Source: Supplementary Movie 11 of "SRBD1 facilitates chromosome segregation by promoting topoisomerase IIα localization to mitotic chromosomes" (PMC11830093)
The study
The authors use human HCT116 colon carcinoma cells in which both copies of SRBD1 carry an mAID-mClover degron tag, so that adding 5-Ph-IAA rapidly destroys the protein. They remove SRBD1 at chosen cell cycle stages and film the chromosomes in living cells.

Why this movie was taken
It belongs to a set testing whether depleting condensin subunits changes what happens in cells lacking SRBD1. Degron clone 1 cells were transfected with siRNA against CAP-D3, a condensin II subunit, held in G2 with the CDK1 inhibitor Ro-3306, given 1 µM 5-Ph-IAA for 1 h, then washed and released just before imaging, 48 h after transfection. Red is H2B-mCherry, a histone label showing DNA. Single panel, spinning-disk confocal, 60x objective. The methods give 12-16 planes 1 µm apart, every 2 min, for synchronized cells; how these map onto the file's frames is not stated, and some frames repeat. No clock or scale bar is visible in the first and last frames.

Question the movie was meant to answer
How do the chromosomes behave as a cell lacking SRBD1 and depleted of CAP-D3 goes through division?

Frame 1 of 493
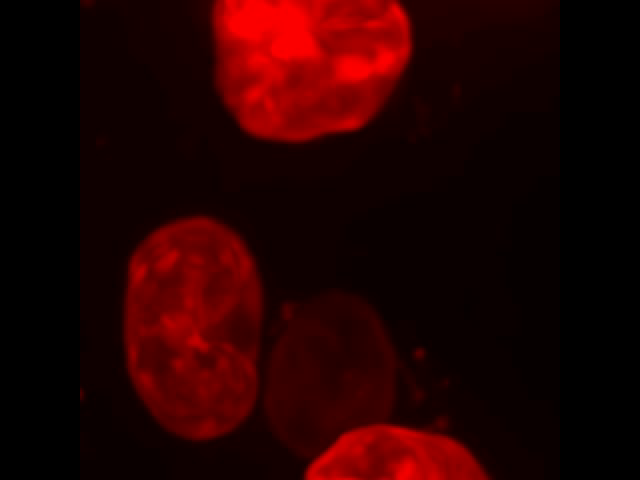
These human colon carcinoma cells are about to turn diffuse G2 chromatin into separate, paired sister chromatids and then pull the sisters apart. In other human cells, condensin II, which contains CAP-D3, sits in the nucleus and starts shaping chromosomes in prophase. Condensin I, mostly cytoplasmic, reaches them after the nuclear envelope breaks down. Together with topoisomerase II, the condensins fold and stiffen chromatids and help sisters untangle, so that the spindle can separate them cleanly. Here SRBD1 has been degraded during the G2 arrest and CAP-D3 targeted by siRNA, so the experiment asks whether lowering condensin II changes how chromosomes without SRBD1 condense, align and segregate. Removing Ro-3306 frees CDK1 to drive mitotic entry.

The cells have not visibly entered mitosis. H2B-mCherry fills four rounded nuclei with smooth, sharp edges, implying intact envelopes, and no separate chromosomes can be made out. Denser chromatin lies along the rim and in patches and folds, while the darker pockets are probably nucleoli. This fits G2, although H2B alone cannot distinguish it from earlier interphase or very early prophase. The much fainter nucleus probably expresses less H2B-mCherry, so its brightness says little about compaction. Neither SRBD1 loss nor CAP-D3 knockdown can be judged from this channel.

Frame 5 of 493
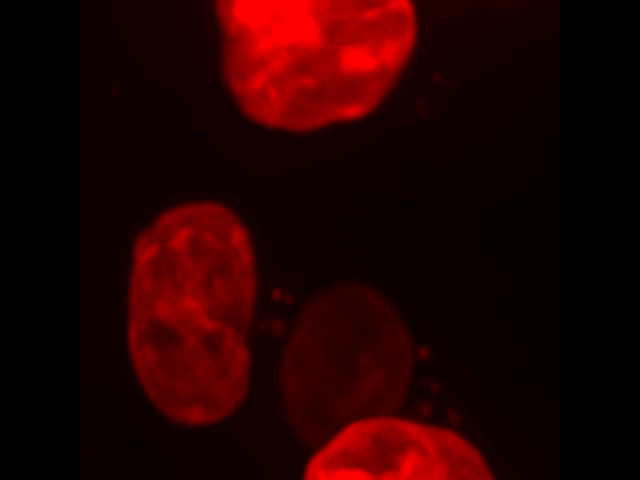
The cells remain before visible mitosis: all four nuclei keep smooth, continuous borders, and chromatin has not resolved into threads. Interphase-like chromatin this soon after Ro-3306 washout is expected, because CDK1 must first phosphorylate enough of its targets, including condensin II and lamins, before chromosomes condense and the envelope opens. It is therefore not yet evidence of a condensation defect from losing SRBD1 or CAP-D3.

The nuclei shift slightly, and the gap between the elongated nucleus and its faint neighbour widens, probably through cell movement or settling after washout. In the elongated nucleus, a denser chromatin band now runs in from a shallow notch in its side, with two dark, probably nucleolar, pockets beneath it. This suggests an envelope fold, although nuclear rotation or a change in focus could also expose it. All the change comes in one step and the following images repeat it, so no rate of chromatin reorganisation can be read.

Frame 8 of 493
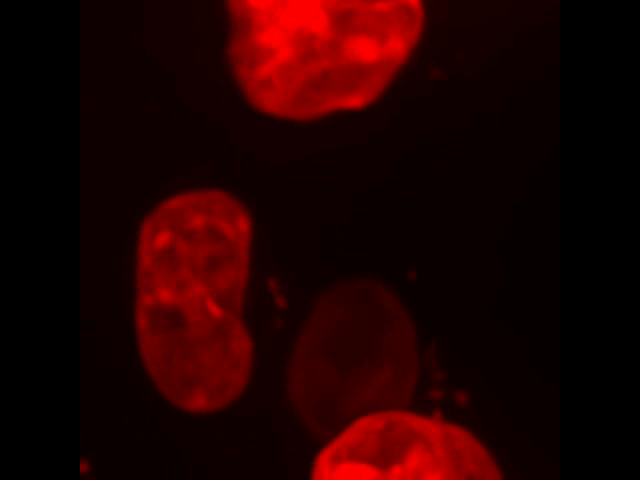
The cells are still before visible mitosis, with continuous nuclear borders and no separate chromosomes. What has changed is the shape of the elongated nucleus, which is now more bean-shaped: its side notch has deepened, and the broad chromatin band beside it has become a short, sharp streak running inward from it. The persisting notch strengthens the reading of an envelope fold, with chromatin pressed along it. In other cells, microtubules and dynein around the centrosomes can indent the envelope before it breaks down, but ordinary cytoskeletal pressure or nuclear rotation would look similar.

That nucleus also shows more small dense spots, and one of its two probable nucleolar pockets is no longer distinct. Early chromatin compaction could contribute, but a slight turn or focal change is just as plausible, and no threads have formed. Scattered H2B-mCherry spots outside the nuclei have moved; some may be lysosomes holding acid-stable mCherry. Nothing here yet tests SRBD1 or CAP-D3 loss.

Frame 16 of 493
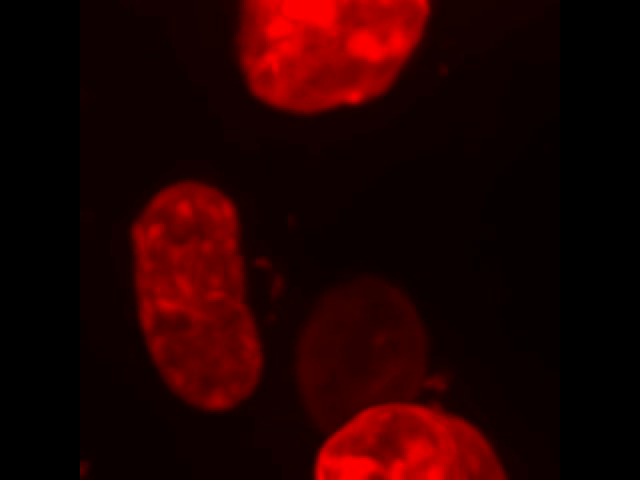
The elongated nucleus may be starting prophase compaction. Its chromatin has turned from mostly smooth to granular, with dense spots and short streaks now spread even through the half that was nearly uniform and beaded along the rim. Compacting chromatin gathering into local clumps would look like this, and the spread across the whole nucleus makes it more convincing than the few spots seen earlier. Rotation or a new focal level remains possible, because the texture appears in a single step as the nucleus narrows and tilts.

Its border is still continuous, one probable nucleolar pocket persists and no threads are resolved, so the envelope is probably intact. The side notch has become shallower and its chromatin streak has shortened and turned, which suggests a flexible fold rather than a steadily deepening indentation. The neighbouring nuclei keep their interphase-like texture, so any entry is not synchronous. Condensin II normally helps prophase compaction in other cells, but with knockdown unmeasured and no control, this cannot show whether compaction is delayed.

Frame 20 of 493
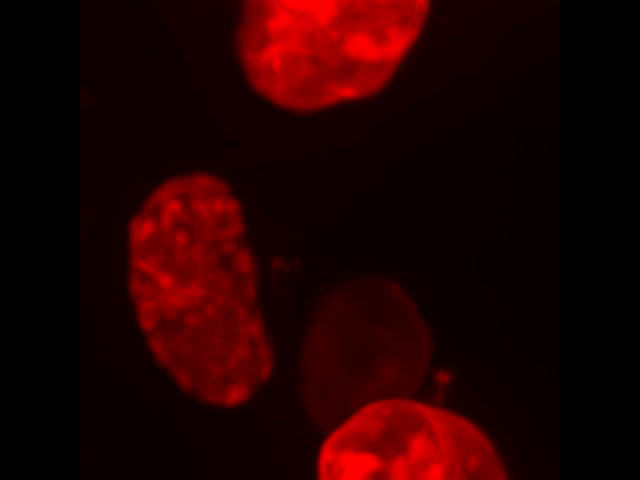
The elongated nucleus is now probably in prophase, its chromatin gathering into compact segments. H2B-mCherry has sharpened into short rods and beads separated by darker gaps, most clearly in the upper half and along the rim. This continues the earlier granular change while the neighbouring nuclei keep their interphase-like texture, so a focus shift alone is now a weaker explanation. The remaining probable nucleolar pocket has also become indistinct. Nucleolar disassembly as CDK1 shuts down rRNA synthesis would fit, though rotation could hide it.

The beaded rim still follows a continuous outline, so compaction is probably occurring inside a largely intact envelope, with some chromatin attached to it. The side notch has nearly flattened, arguing against a steadily deepening, centrosome-driven indentation, and the bright streak now near the opposite side may be condensing chromatin rather than a fold.

If knockdown worked, some prophase compaction can proceed with reduced CAP-D3, perhaps through residual condensin II or histone changes; whether it is slower cannot be judged here.

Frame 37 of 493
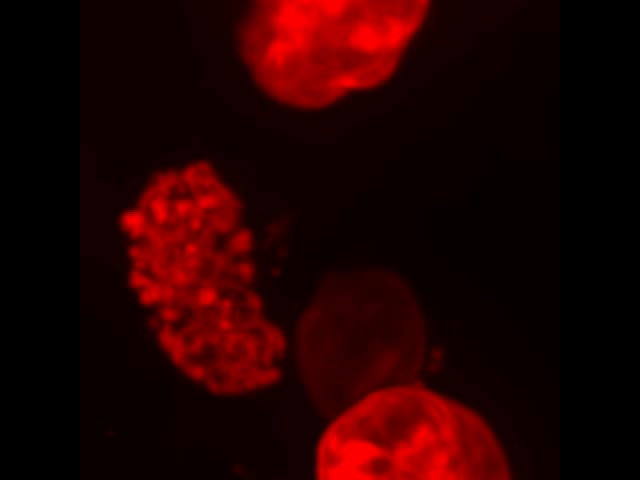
The elongated nucleus is now clearly in late prophase, or perhaps early prometaphase, because its chromatin has condensed into thick, separate segments. This happened in two visible steps: first the half farther from the faint neighbour became coarsely beaded while the other half stayed finer, then both resolved, the lagging half into thinner, curved threads. A focal difference could exaggerate that unevenness, but progressive compaction in two successive steps makes rotation alone an unlikely cause.

The smooth rim has broken into knobs separated by dark gaps. Chromosomes condensing against the envelope and detaching between attachment sites would produce this, as would early envelope breakdown; H2B cannot separate them. The chromosomes still hold the nucleus's elongated shape, so spindle microtubules have not visibly gathered them.

The neighbours remain interphase-like. Substantial compaction has therefore occurred without SRBD1 if degradation worked, and despite any CAP-D3 knockdown, though residual condensin II or, after envelope opening, condensin I could contribute. Chromatid resolution remains untested.

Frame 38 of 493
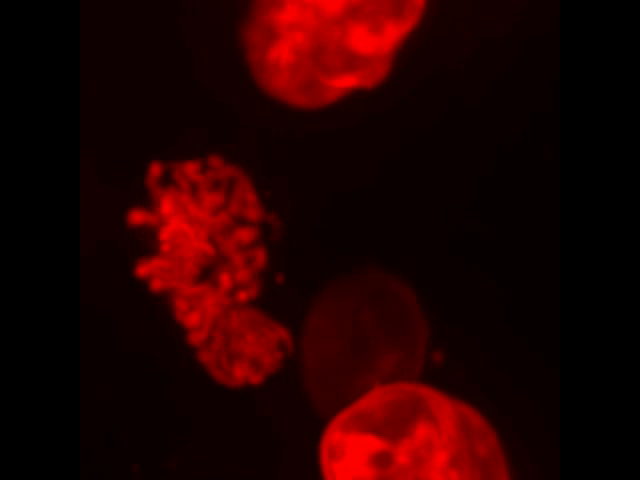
The dividing cell has probably entered prometaphase, its nuclear envelope having opened around at least the larger part of the nucleus. There the rim no longer confines the chromosomes: on the side away from the faint neighbour, two chromosome arms or ends stick out past the former outline, and the short knobs have become longer, winding threads with clear gaps. Once the envelope opens, spindle microtubules can reach chromosomes and push or pull them, which probably explains the projections and the denser cluster behind them, though chromosomes overlapping in depth would also look dense.

The end nearest the faint neighbour behaves differently. It has become a rounded lobe, set off by an indentation, with finer, less resolved threads inside a smoother border. Its envelope may be opening later, or its chromosomes may be lagging in compaction or lying out of focus. Uneven condensation could reflect impaired condensin II, but one cell without a control cannot show that. The neighbours remain in interphase-like states.

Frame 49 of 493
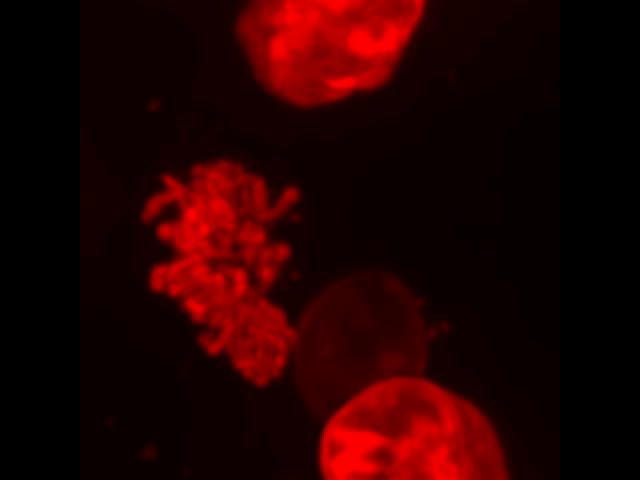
The dividing cell is now clearly in prometaphase. Chromosomes have lost the old nuclear outline along most of its length, and long, rod-like arms stick out on both flanks, including the side that was still smooth. Microtubules entering after envelope breakdown probably pull on kinetochores, while chromokinesins and growing microtubule tips push arms outward. The main mass has drawn in and rearranged, but no metaphase plate has formed.

The lobe nearest the faint neighbour has narrowed, its border has become ragged and a hooked arm protrudes beside it. Its envelope has therefore probably opened too, supporting a delay there rather than a lasting difference, though its threads remain finer and more crowded than elsewhere.

All this appears in one step. Distinct arms show that chromosomes can still individualise substantially under these conditions, perhaps with condensin I now helping, but sister chromatids cannot be distinguished, so their untangling remains untested.

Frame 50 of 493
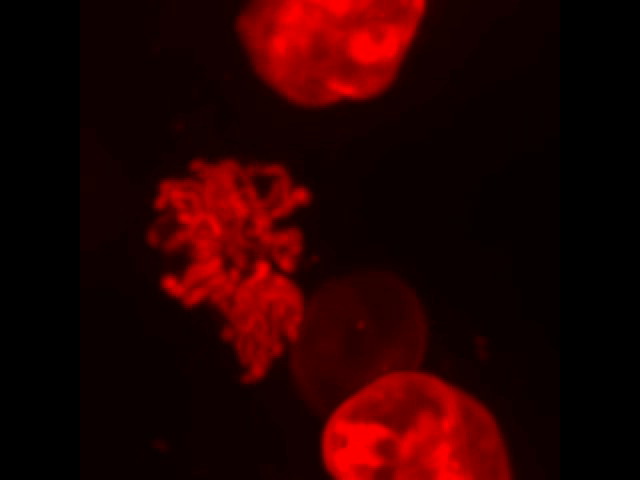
The dividing cell's spindle is probably drawing the larger group of chromosomes into an early prometaphase rosette. Their arms now radiate from a common central region, with longer rods and open loops along the flanks, as expected if microtubules hold kinetochores inward while polar ejection forces push arms out. There is still no plate, and without labelled tubulin the spindle's position is a guess.

The lobe beside the faint neighbour has shifted toward this group and now lies against it, perhaps drawn in by microtubules. Yet it keeps a smooth, convex shoulder, a dark cleft separates part of it from the neighbouring arms, and its threads remain finer and more crowded; only its far end has tapered into protruding ends. The persisting contrast weakens my view that this is only a brief delay. Residual envelope, uneven compaction or entangled chromosomes could explain it, but H2B cannot distinguish them, or assign the cause to SRBD1 or CAP-D3 loss.

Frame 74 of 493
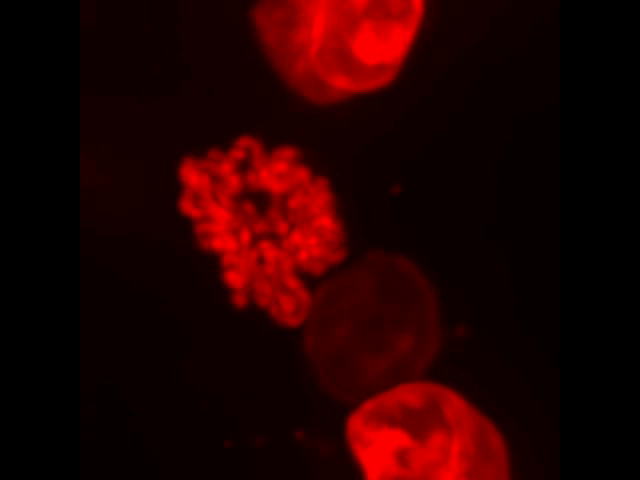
The dividing cell's spindle has probably gathered all its chromosomes into one prometaphase ring, seen roughly end-on. The finer lobe beside the faint neighbour first loosened into separate threads, then was drawn into the group as arms fanned around a common centre. That corrects my last note: the lobe's contrast was mostly a delay in release or compaction, not a lasting entanglement.

By the end the chromosomes surround an almost clear centre, with a short tongue still protruding where the lobe was. In other human cells, chromosomes form such a ring around the nascent spindle, with kinetochores facing its microtubules and arms pushed outward, which speeds attachment.

The long rods have become short, thick knobs. Continued shortening, perhaps driven by condensin I, would do this, but arms turning along the viewing axis would look similar. Chromosomes can thus be gathered under these conditions; alignment and sister separation remain untested. The neighbours stay interphase-like.

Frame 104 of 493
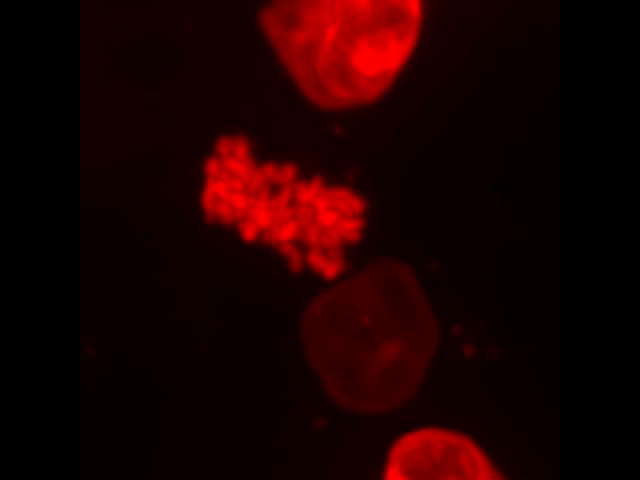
The dividing cell's spindle is now aligning the chromosomes, turning the prometaphase ring into a broad, rough band that is probably a forming metaphase plate seen nearly edge-on. The clear centre filled in, then the mass narrowed sharply along one axis and afterwards changed little. Sister kinetochores attaching to opposite poles would draw chromosomes toward the spindle equator; the spindle probably also turned, since the ring had been seen end-on.

The late tongue first opened into a loop of long arms. A clump then lay outside the mass, probably chromosomes not yet aligned, before it could no longer be told apart from the band, presumably through congression. Those long arms suggest that the earlier short knobs partly reflected orientation rather than shortening alone.

Arms still protrude, especially beside the faint neighbour, so alignment may be incomplete. Substantial congression is thus possible under these conditions. No sister separation is visible, so chromatid untangling remains untested.

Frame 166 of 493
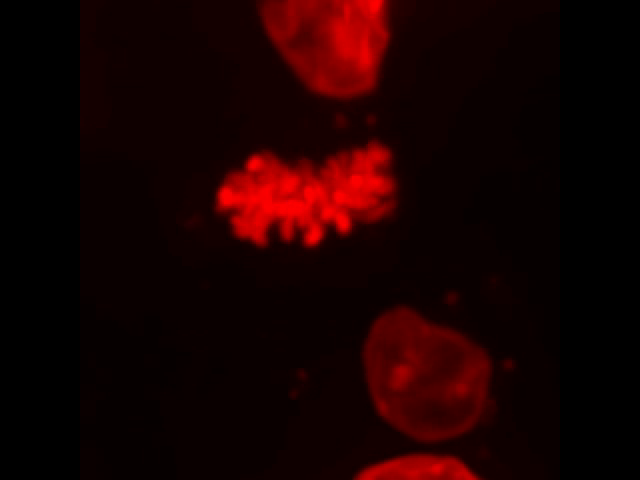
The dividing cell is holding its chromosomes at the spindle equator without separating the sisters, so it remains in late prometaphase or metaphase. The band first broadened again, with a long arm reaching toward the faint neighbour, then became a narrower but still rough plate. My last note therefore caught congression before the plate had settled, although tilting in depth could also change its apparent width.

The plate also swung round and then tilted partly back, probably as cortical dynein pulling on astral microtubules turned the spindle. Arms keep changing on both pole-facing sides, including a loop that appeared and was then lost from view. Kinetochores may be aligned while polar ejection forces move the arms, so protrusions alone do not show misalignment.

A new image appears every six frames, so this interval holds ten recorded steps, about 20 min if each is one 2 min time point. The spindle checkpoint may be waiting for the last kinetochores. Two companion cells with SRBD1 intact also hold rough plates for at least this long, so the wait is no sign of a defect. Whether the sister chromatids have untangled remains untested.

Meanwhile the faint nucleus gains a dense curved seam, briefly trails a dim pouch behind it, then ends up farther away with sharper dense spots. It probably rolled or squeezed past an obstacle, though a second overlapping nucleus is possible.

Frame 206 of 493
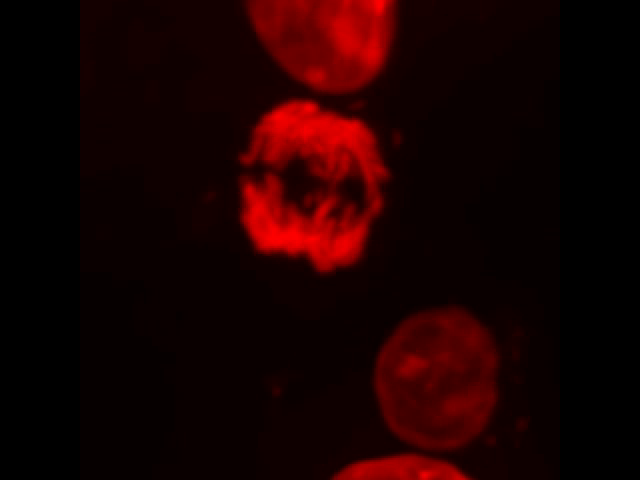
The dividing cell has entered anaphase, and its sister chromatids are moving to opposite poles. Beforehand the plate kept turning: it briefly spread out with loose loops, probably because it tilted toward a face-on view, then narrowed. Its protruding arms next drew into a smoother mass of short, fine segments, probably at or just before anaphase onset, as falling CDK1 activity weakened polar ejection forces. One recorded step later the mass had swollen into a rounded ball, its thinning middle still crossed by many pole-to-pole strands. Only in the step after that did a gap open between two sets. This implies that the checkpoint was satisfied and separase had cut cohesin. Onset came about 26 recorded steps after the envelope opened (roughly 50 min at 2 min each), sooner than in two companion cells with SRBD1 intact (about 37-39 steps), so entry into anaphase was not delayed.

Many thin arms trail into the gap, and along one flank a curved chromatin strand still appears to join the two sets. Kinetochores probably lead while the arms lag. The SRBD1-intact cells pass through the same strand-crossed ball, with connecting chromatin about as strong, so this looks like ordinary mid-anaphase. A companion cell lacking SRBD1 after non-targeting siRNA also begins to open its plate, but its sisters never part. This cell has already gone further, which is consistent with CAP-D3 depletion helping, though each condition is a single cell. Whether the strand resolves will be more telling.

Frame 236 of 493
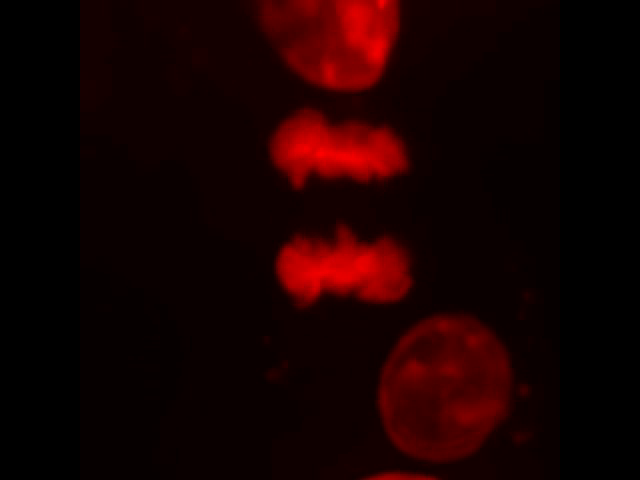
The dividing cell has separated its sister chromatids into two visibly distinct sets and is now in late anaphase, perhaps near telophase. The flank strand from my last note was gone by the next visible change, leaving a long arm trailing from the set nearer the large neighbour. It was therefore either overlapping arms or a linkage that quickly resolved, for instance through topoisomerase II decatenation. On the opposite flank a fainter, nearly continuous thread, under a fifth of the sets' brightness, spanned the gap for three recorded steps (about 6 min at 2 min each), then parted. Two companion cells with SRBD1 intact show no such thread once their sets part, so it may be a late-resolving linkage, though closely apposed arm tips could mimic it.

The sets move about a third farther apart, mostly in the first two steps, while the trailing arms draw in to short stubs, so the gap clears largely because arms catch up with their kinetochores and probably shorten. In other human cells, a second wave of condensin I binds in early anaphase, when chromatids are most compact (PMC6028534).

The sets carry nearly equal H2B-mCherry, fitting an even share of DNA. Each is now a smoother, softer-edged band, which could reflect chromosome clustering, early decondensation or a focal change. No lasting chromatin bridge is visible, unlike the companion cell lacking SRBD1 after CAP-H2 siRNA, whose bridge lasts to the end of its movie; histone-free ultrafine bridges would escape H2B-mCherry.

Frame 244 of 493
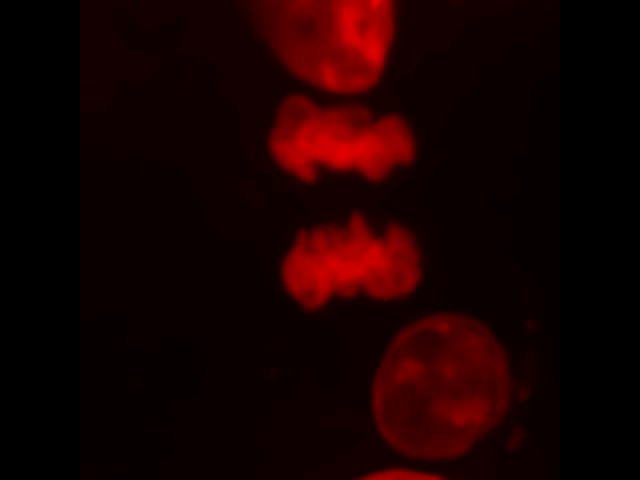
The daughter chromosome sets are still moving apart, but slowly, and are probably passing from late anaphase into telophase. In one visible step their separation grows only about 3%, while each set becomes slightly broader and its H2B-mCherry signal becomes dimmer and more even, losing the intense central streak. Early decondensation would do this, as phosphatases reverse mitotic phosphorylation and the same chromatin fills more volume. The neighbours' texture also shifts, however, so a focal change may contribute.

The sets have not fused into smooth nuclei. Blunt, finger-like arms point into the gap, most clearly from the set nearer the faint neighbour, and lobes separated by clefts mark the other. My last note's "smoother" bands were therefore probably partly focal. Envelope could already be assembling around these surfaces, but H2B cannot show it.

The gap stays free of visible chromatin, which strengthens the view that the earlier strands did not leave a lasting bridge. A companion cell with SRBD1 intact also keeps short arms pointing into its gap at this stage, so these stubs alone do not indicate weaker compaction after CAP-D3 or SRBD1 loss.

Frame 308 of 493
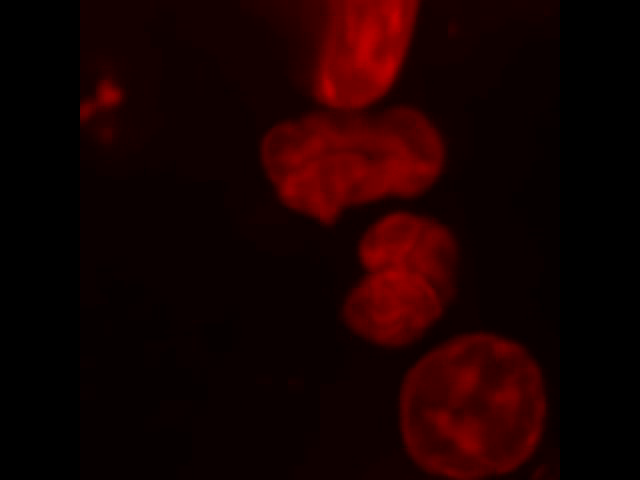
The dividing cell is completing telophase: each daughter is turning its chromosome set into an interphase-like nucleus. H2B-mCherry keeps dimming and spreading as the masses swell, especially the one beside the large neighbour, and continuous, rim-like borders appear. Decondensation within a re-forming envelope, swelling through nuclear import, would produce this. It strengthens the earlier decondensation reading, with focus a smaller factor.

The blunt arms are mostly absorbed, though a short point remains on the larger nucleus. That nucleus opened into a ring around a dim centre, which then partly filled. Telophase chromosomes often form such a ring around the pole in other cells, though tilt could also expose or hide it. Its sister turned and folded into two rounded lobes, either one deeply cleft nucleus or two overlapping compartments.

The gap narrows but shows no chromatin bridge, so segregation succeeded in bulk. The lobing may reflect poorly gathered chromosomes or ordinary telophase shape; the sisters' different apparent sizes may be orientation, not unequal DNA.

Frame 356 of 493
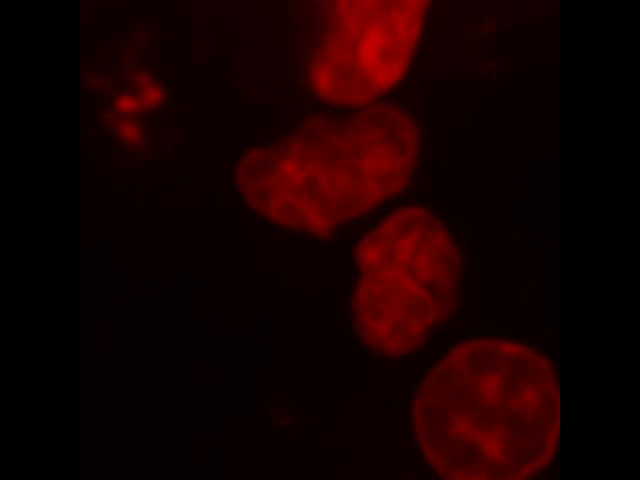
The daughter nuclei are maturing into early G1, with chromatin spreading through re-formed nuclei while their irregular shapes only partly relax. In the larger daughter, the H2B-mCherry signal loses its broad ring-like pattern and becomes a coarse network. A small dark pocket with a denser rim is distinct by the end, probably a nucleolus reassembling as rRNA transcription resumes, although an envelope fold or a change in focus could look similar.

The sister's side cleft becomes a shallow notch, so both lobes share a more continuous outline. This favours one folded nucleus over two separate compartments. The curved, dense seam that remains inside is probably an envelope fold lined with chromatin, though overlapping lobes cannot be excluded.

The larger daughter keeps bulges and a blunt point facing its sister, perhaps where envelope formed around a trailing arm. No visible chromatin strand extends from it across the gap. Bulk segregation therefore ends in decondensed but misshapen nuclei; whether SRBD1 or CAP-D3 loss causes the shape needs controls.

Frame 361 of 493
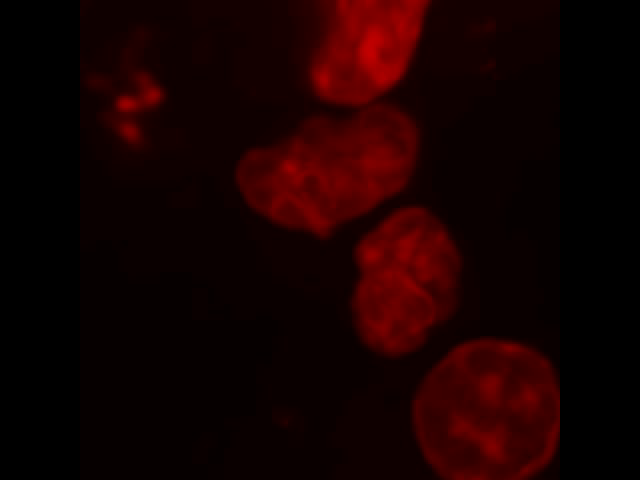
The daughter nuclei show no visible change: both keep the same irregular outlines, the larger one its dark, probably nucleolar pocket and the blunt point facing its sister, and the smaller one its side notch and curved internal seam. The neighbouring interphase-like nuclei and the scattered H2B-mCherry spots outside them are also unchanged, so these are probably repeats of one recorded time point. The lack of change therefore does not show that chromatin decondensation has finished or that the misshapen envelopes have become fixed.

The early G1 reading stands, with no chromatin bridge visible between the daughters. Whether the lobes and folds relax as the nuclei grow and their lamina matures, or persist, needs later time points, and linking them to SRBD1 or CAP-D3 loss still needs controls.

